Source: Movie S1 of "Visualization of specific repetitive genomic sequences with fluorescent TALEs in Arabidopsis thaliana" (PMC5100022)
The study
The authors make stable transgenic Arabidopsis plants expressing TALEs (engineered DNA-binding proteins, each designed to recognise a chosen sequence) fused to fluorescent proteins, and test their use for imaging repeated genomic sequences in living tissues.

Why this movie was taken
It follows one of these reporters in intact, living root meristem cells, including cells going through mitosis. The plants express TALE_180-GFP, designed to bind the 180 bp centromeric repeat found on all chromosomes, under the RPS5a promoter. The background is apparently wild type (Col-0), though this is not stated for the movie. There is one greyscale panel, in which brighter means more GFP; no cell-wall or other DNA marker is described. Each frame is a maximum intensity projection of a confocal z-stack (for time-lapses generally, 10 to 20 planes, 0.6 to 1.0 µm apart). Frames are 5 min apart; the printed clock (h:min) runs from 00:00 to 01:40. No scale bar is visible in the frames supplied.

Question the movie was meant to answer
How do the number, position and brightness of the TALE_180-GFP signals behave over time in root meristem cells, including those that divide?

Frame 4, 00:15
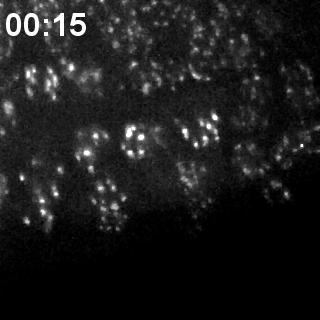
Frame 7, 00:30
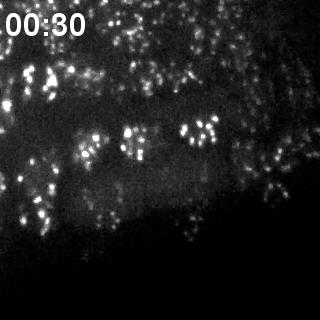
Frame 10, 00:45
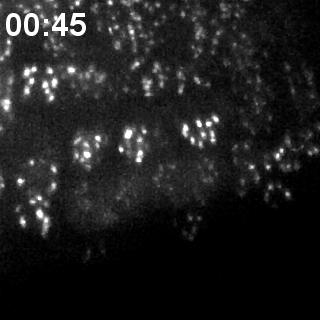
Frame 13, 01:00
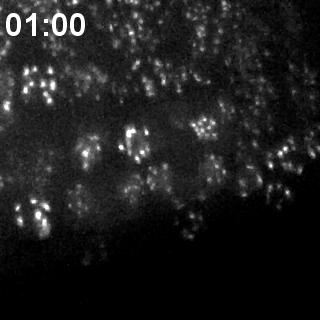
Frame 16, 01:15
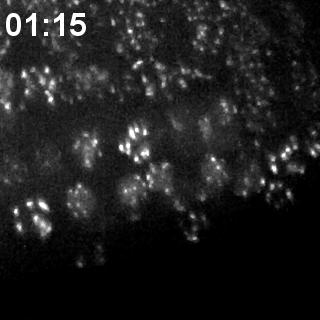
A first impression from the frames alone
TALE_180-GFP leaves its centromeric targets within a frame or two of mitosis but takes over an hour to refill them. Seen: three nuclei lose bright foci within one or two frames (about 00:15, 00:20 and 01:00 to 01:05). Only a dim plate and fainter sister bands remain, while haze spreads through the cells. Daughters regain rounded nuclear haze and small foci, but at 01:40 their foci are still weaker than those of interphase neighbours. Established: the 180 bp arrays persist through mitosis, so the binding sites are not lost. Inference: condensed or kinetochore-covered repeats probably exclude the TALE, or a mitotic change lowers its affinity. In early G1 the arrays may stay poorly accessible, or simply be unreplicated. Haze precedes strong foci, so nuclear import does not look like the only limit. The asymmetry may report on access to centromeric chromatin rather than on the DNA sequence itself.

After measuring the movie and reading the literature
Centromere tag drops off in mitosis, returns gradually
In three of three dividing plant cells a fluorescent centromere tag mostly left its spots within about 10 minutes, and in four of four daughter nuclei followed the spots came back as the nuclei refilled but stayed dimmer than before, perhaps largely because each daughter holds half as much DNA.

What cannot be tested comes first. The movie has no chromatin or cell-cycle marker, no summed z-stack and no second probe, so every cause below is inferred. The claims cover three divisions and four daughter nuclei in one root.

In root meristem cells expressing a GFP-tagged TALE that binds the 180 bp centromeric repeat, bright centromere spots collapse as cells divide, in 3 of 3 clear divisions. Within two frames the focal signal fell to 0.23, 0.18 and 0.34 of its earlier value. One undivided neighbour stayed at 1.00-1.03 throughout. Another was steady for cells A and B but fell to 0.63 during cell C's loss, so C is the weakest case. In A and B, GFP haze rose at the same time in the dividing cells and not in control gaps. A dim plate and sister bands remain.

Recovery could be followed in the four daughters of A and B. Spots reached half of their final level about 25-35 minutes after anaphase. Nuclear haze led or lagged by a frame or less, with mixed sign, though one daughter is poorly constrained. The share of nuclear signal in spots shows no clear climb while the nuclei refill. This favours nuclear re-formation and import as the limit on early recovery, against the first reader.

At the end, 70-75 minutes after anaphase, that share is 0.20-0.33 in daughters against 0.57-0.61 in the two usable mothers. Individual spots are 0.52-0.65 as high as in mothers A and B, close to what half the repeat copies would give, although mother spots saturate. An undivided neighbour is as dim as the daughters, with a share of 0.25, so dim spots do not by themselves mark slow post-mitotic refilling. A refill time was not reached.

Why the protein leaves is untested. The free level in mitotic cytoplasm is no lower than the darkest parts of the A and B mother nuclei, which leans towards weaker binding over simple dilution.

The source paper already reports lower levels from prometaphase to telophase and suggests compaction. Its Fig. 3B shows spots still dim at 65-100 min, without comment. A mouse satellite TALE leaves in late prophase and returns by early telophase, whereas two human centromere TALEs remain visible in mitosis. The other two movies show non-dividing cells.

The mitotic loss is real and already reported. What remains is an unproven hint that early G1 centromeres hold less of the probe.

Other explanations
1. Halved copy number and optics explain dim G1 spots. FOR: spot height 0.52-0.65 of the mother, with mother spots saturated. AGAINST: B daughters' summed focal signal is 0.22-0.28 of the mother while net nuclear signal is 0.44-0.49. Small spots falling under threshold could cause this. About 55% as main cause.
2. Poorly accessible centromeres in early G1. FOR: focal share 0.20-0.33 in 4 of 4 daughters against 0.57-0.61 in the two usable mothers. AGAINST: undivided R1 has the same low share (0.25), so the state is not specific to the first hour after mitosis; copy number is not separated. About 22%.
3. Dilution at nuclear envelope breakdown. FOR: haze appears at once. AGAINST: free level does not clearly fall. As sole cause of loss about 15%.
4. Bleaching, drift or focus. AGAINST for A and B: both neighbours steady. FOR in C: R1 fell to 0.63 in the same frames, but R2 was 1.02. As the cause of loss under 3% for A and B, about 5% for C; it does affect recovery size.
5. Import is not limiting because haze precedes foci (first reader). Lags are mixed in sign (+0.3, +1.0, -0.6, -0.2 frames). Not supported.

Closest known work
Nearest: PMC3973286 (opened). GFP-msTALE on mouse major satellite largely dissociates in mid to late prophase, keeps residual metaphase binding and reassociates in early telophase; condensation is proposed, and FRAP/FLIP show dynamic binding. Same: mitotic loss with residual signal. Differs: mouse cells, fixed mitotic cells, return by early telophase, no G1 time course in the passages read. Left as new: only the timing and size of the return in living Arabidopsis daughters, and that is visible unmeasured in the source paper's Fig. 3B.
PMC5385610 (opened): thioredoxin-fused centromere TALE stays bound through mitosis in HeLa, the opposite result.
PMC5225478 (opened): BiFC-TALE labels human alpha-satellites in mitosis, also the opposite.
PMC5100022: source paper. PMC5599988 (live CRISPR telomere imaging in plants) and PMC5156526 (transcription factors on mitotic chromosomes) were seen only as search results.

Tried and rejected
- "Haze precedes foci": lags mixed in sign across 4 daughters.
- "Takes over an hour to refill": no refill time measurable; movie ends first. B daughters' rise is mostly over by 40-50 min, A daughters creep up while the upper field also brightens 23% from frame 16 to 21.
- "Weaker than interphase neighbours": fails for R1.
- Cell C: daughters not trackable; neighbour R1 dimmed during its loss.
- Cell A mother-to-daughter focal ratio: 0.55 to 2.13 with ROI radius; A focal share 0.45-0.87.
- BdR lag: unstable to ROI shift.
- Cytoplasm haze after about frame 11: spots become covered by daughter nuclei.
- Fourth division at left: plausible only.

